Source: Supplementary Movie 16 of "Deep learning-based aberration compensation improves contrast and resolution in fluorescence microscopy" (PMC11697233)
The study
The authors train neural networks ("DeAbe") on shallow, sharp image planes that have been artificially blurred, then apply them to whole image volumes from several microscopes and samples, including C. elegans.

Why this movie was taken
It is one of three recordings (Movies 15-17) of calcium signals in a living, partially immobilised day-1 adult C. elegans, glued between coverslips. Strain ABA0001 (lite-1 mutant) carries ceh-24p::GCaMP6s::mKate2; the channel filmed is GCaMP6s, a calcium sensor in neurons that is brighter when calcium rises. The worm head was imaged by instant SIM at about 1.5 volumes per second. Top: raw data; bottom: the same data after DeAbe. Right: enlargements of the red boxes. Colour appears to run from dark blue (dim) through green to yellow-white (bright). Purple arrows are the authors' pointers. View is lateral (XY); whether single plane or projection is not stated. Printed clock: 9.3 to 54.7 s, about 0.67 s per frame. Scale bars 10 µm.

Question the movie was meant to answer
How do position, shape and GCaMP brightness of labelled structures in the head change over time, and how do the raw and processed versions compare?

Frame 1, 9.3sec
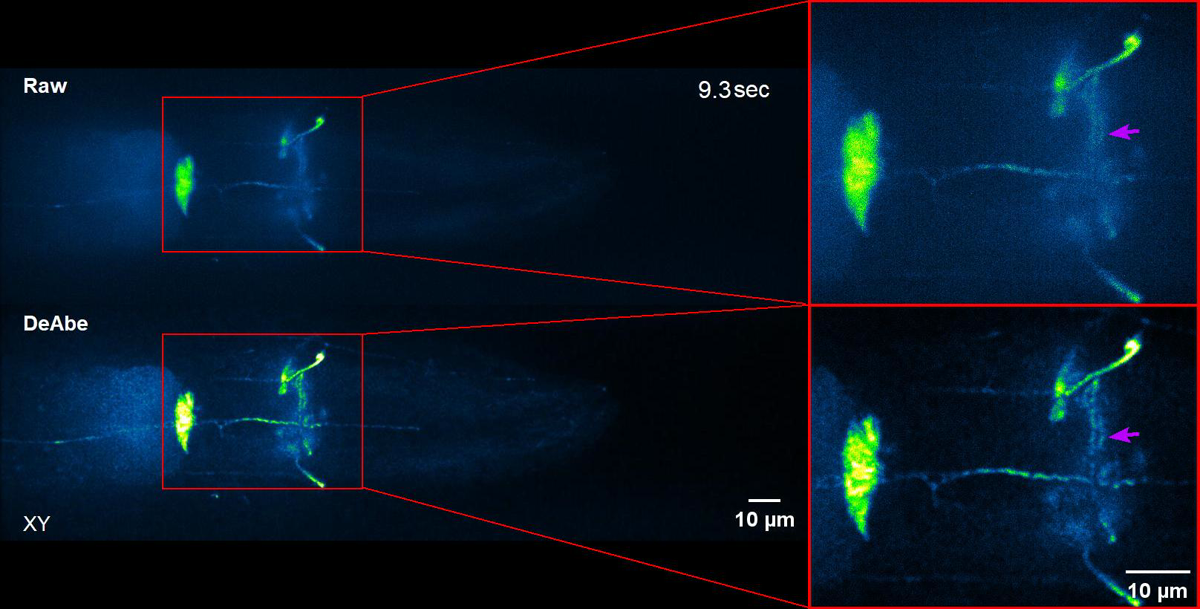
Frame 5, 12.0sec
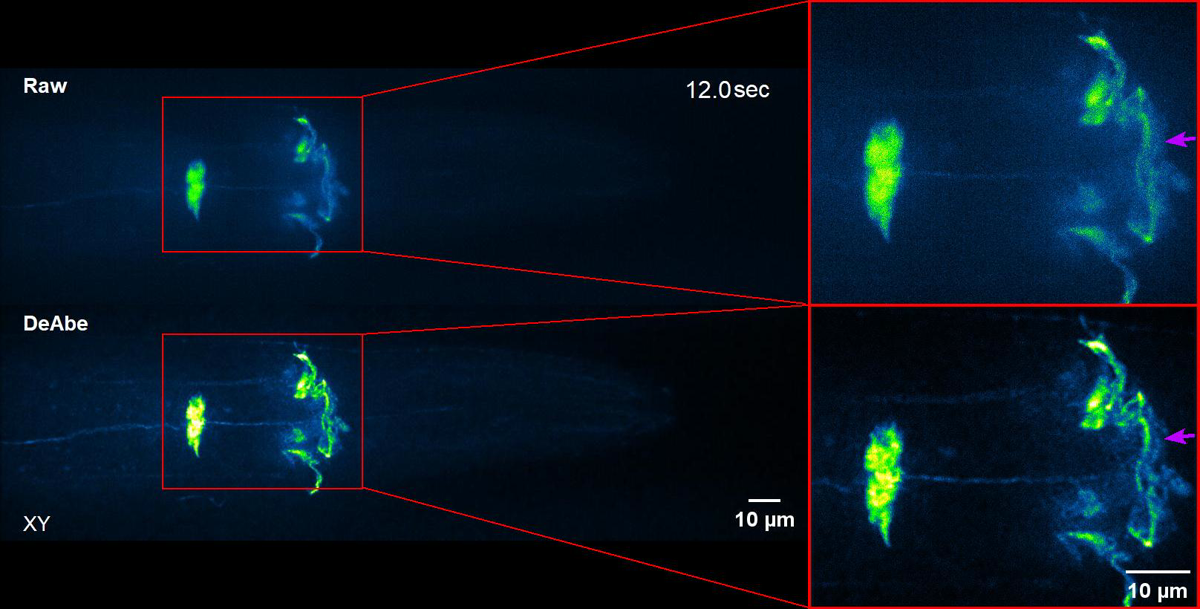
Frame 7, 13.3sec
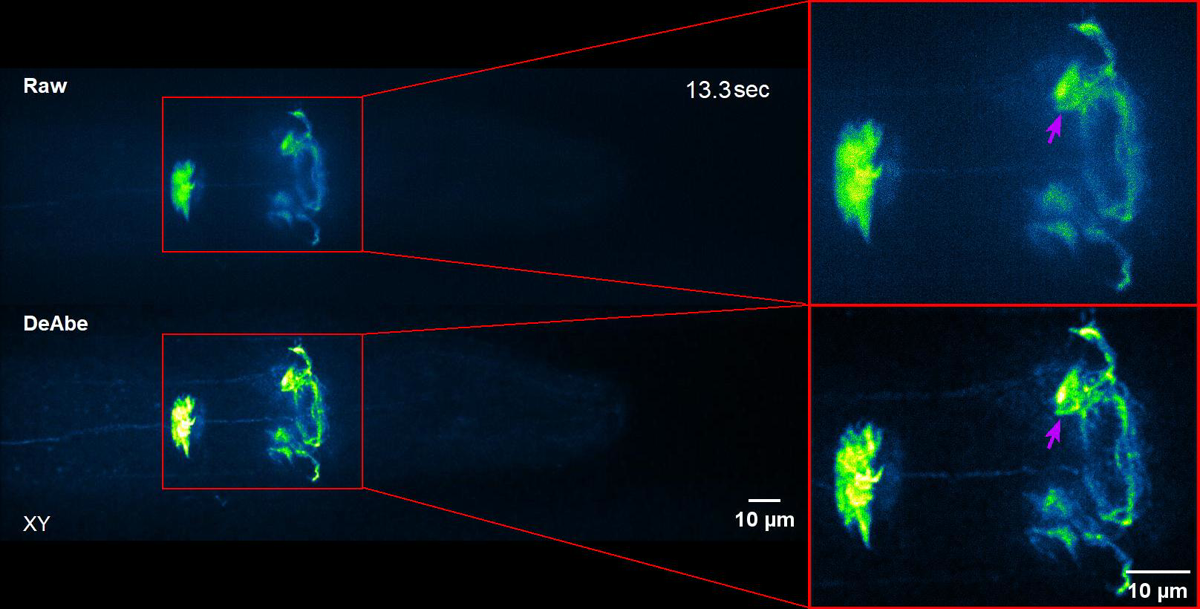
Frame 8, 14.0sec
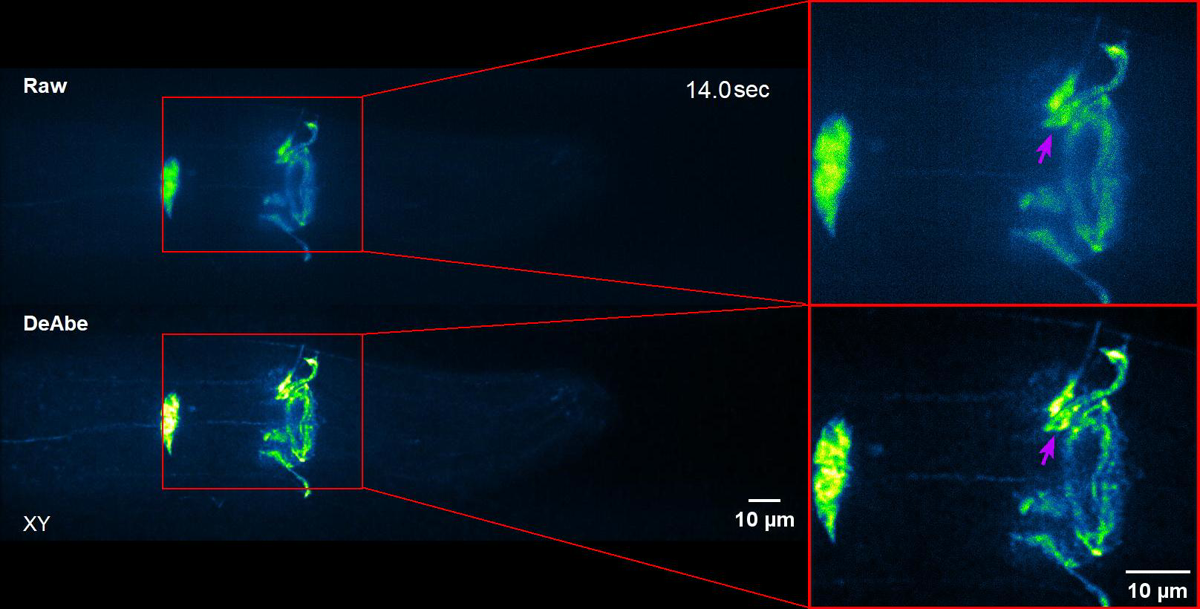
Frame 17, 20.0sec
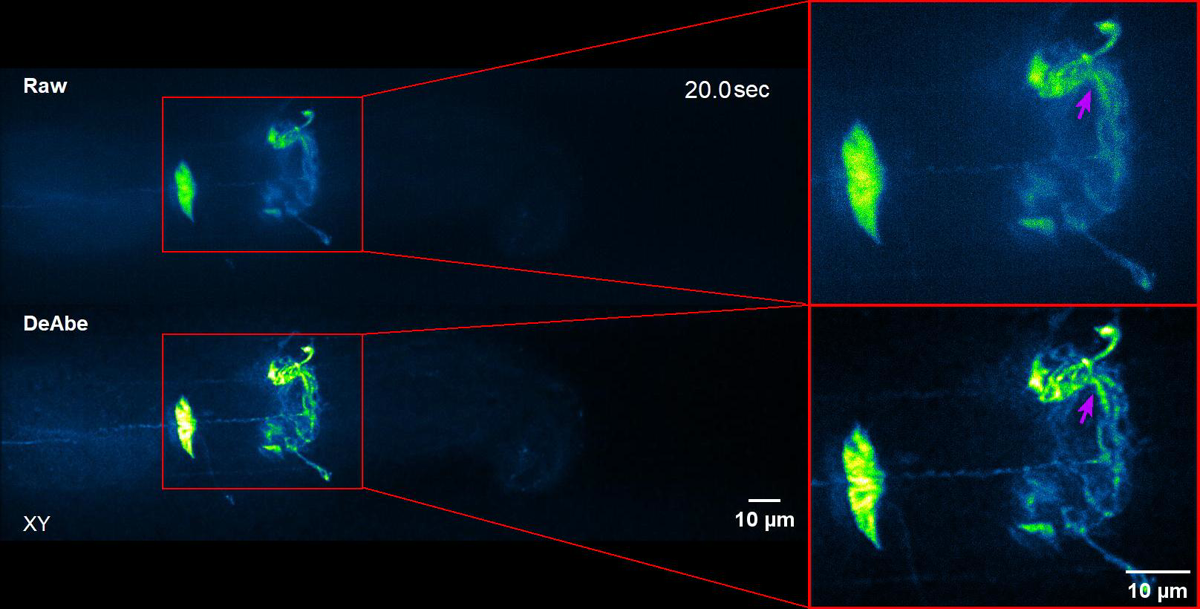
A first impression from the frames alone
Central process and opposite lateral process tend to be bright when the cell bodies and ring are dim. Seen: the central process is strongest at 9.3-11 s and 26.7-40 s and returns partly at 54 s, and the raw outer end of the opposite process also tends to be brighter then; both are weaker through most of the two bright neuronal episodes. The central process is not a strict mirror image: it is still strong at 40.0-41.4 s after the neurons have risen and still faint at 52.0 s after they have fallen, so it trails by about 1-2 s. A rigid roll should change all structures together. Inference: opposed activity in different labelled classes or compartments is possible, but a roll that follows the calcium change is simpler.

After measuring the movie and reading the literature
A worm nerve fibre brightens out of step
In one glued worm, part of a thin midline head fibre was several-fold brighter in two stretches when the nerve ring was mostly dim, and it faded about 1.5 seconds after the ring lit up both times, but the two were not true opposites and the pattern did not last.

What cannot be tested comes first: no red channel, no depth and no cell identity are available, so the cause of the brightness change is open.

The labelled neurons are SMD, SIB and SIA sublateral motor neurons, plus pharyngeal muscle m8. The bright blob is probably m8 (inference). A thin fibre runs along the midline from behind it, through the nerve ring, towards the nose.

In one worm, the fibre in front of the blob is clearly bright in 22 of 69 frames, forming two stretches, at 9.3-11.3 s and 30.7-42 s. Median height is 21.7 units against 5.4 in dim frames and 2.8 on empty strips. It is plain in raw data.

The relation to the ring is weaker than the observation suggests. The fibre falls 1.3-1.4 s after the ring rises in 2 of 2 onsets. Its return after the ring falls took about 2, 6 and 6-7 s in three events. Both are sometimes high together and sometimes low together. Zero-lag rho is -0.39, matched by 7% of circular shifts. Tracing the whole fibre lowers it to -0.20, not significant, and the rear stretch shows +0.11. The lateral tip differs only about 1.2-fold, and the upper tip does the same.

Is roll the simpler account? The evidence divides. Against roll alone: the panels are maximum projections, the blob is flat, and in 13 of 13 matched-position comparisons the fibre is 2.8-8.2 times brighter in bright frames, although these reuse a few dim frames. For roll or stretch: the fibre is bowed with a Y stub when bright and straighter with a longer branch in many ring-bright frames; brightness follows blob-to-ring distance (rho -0.44) at least as well as the ring; and width rises weakly as it dims (rho -0.30). I put about 50% on real neuronal signals with different time courses and 35% on pose.

Movie 15 is the full recording of the same worm. At 0-4 s fibre and ring fall together, and at 55-130 s they are unrelated (rho 0.13), with a bright stretch that the sliding pharynx passes. There is no independent repeat.

The source paper pools this region into one ROI and plots no fibre trace. The nearest paper opened, Schwarz and Bringmann, made this transgene and saw SIA and SIB activate in flips; Kaplan and colleagues showed antagonistic, state-dependent SMD activity. What remains new is one unidentified fibre in one worm, switching off shortly after two ring onsets.

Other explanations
1. Roll, stretch or depth change that follows behavioural state as the main cause (about 35%). For: linked bow, stub and branch; blob-to-ring distance rho -0.44. Against: projection data, 13 of 13 matched comparisons, flat blob. Not excluded: 2D offset is a poor measure of roll and the stack may not hold the whole head.
2. Near-side and far-side fibres trading places (about 10%, overlaps with 1). For: the Y stub is not seen in dim frames. Against: at 0-1.3 s a single bright fibre carries the long branch, and at 41.4 s the stub is gone while the fibre is still bright. Needs z.
3. Sampling different stretches as the pharynx slides. True at 55-120 s, when front and rear go in opposite directions (rho -0.36 at 55-130 s) with a bright stretch passing the blob. At 9-55 s they covary, but bright spots are local, so a contribution is possible.
4. DeAbe normalisation: rejected, raw shows the change.
5. Bleaching: cannot give repeated rises.
6. Gut-wave movement: fibre peaks lie near the gut waves at 7, 39 and 57 s but not 24 s; median over 14 waves rises from about 4 to 8. Cannot tell.
7. Chance: two cycles; zero-lag shift test 7%.

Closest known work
Nearest: PMC5384828 (opened, passages), Schwarz and Bringmann 2017. Made the same ceh-24p::GCaMP6s::mKate2 transgene; SMD, SIB, SIA and m8 express it. In larval sleep flips the four SIA cells peak together with unequal size, SIB also activates, SMD signal is low. Left over here: a midline fibre and ring with different time courses in an awake glued adult, cells unidentified.
PMC7014571 (opened, passages), Kaplan 2020: SMDD and SMDV antagonistic; SMD activity depends on forward/reverse state and peaks at reverse-to-forward transitions, also in immobilised worms. Same kind of result, with identified cells and ratiometric data.
PMC6736843 (abstract only): RIS nerve-ring process and branch have compartmentalised calcium; different neuron.
PMC6010301 (abstract only): SMDD proprioceptive head steering.

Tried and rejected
Strict antiphase: rejected. A fixed delay before the fibre returns: rejected, 2, 6 and 6-7 s in three events. The pattern as a property of the whole fibre: not significant. Large defocus as sole cause: median width nearly unchanged. DeAbe artefact: present in raw. Following the pattern later with a window fixed to the pharynx: rho +0.61 at 55-120 s, a sliding-window effect; whole-fibre value 0.13. Opposite lateral tip as a partner: weak and shared by the upper tip. Gut-wave locking: unconvincing.

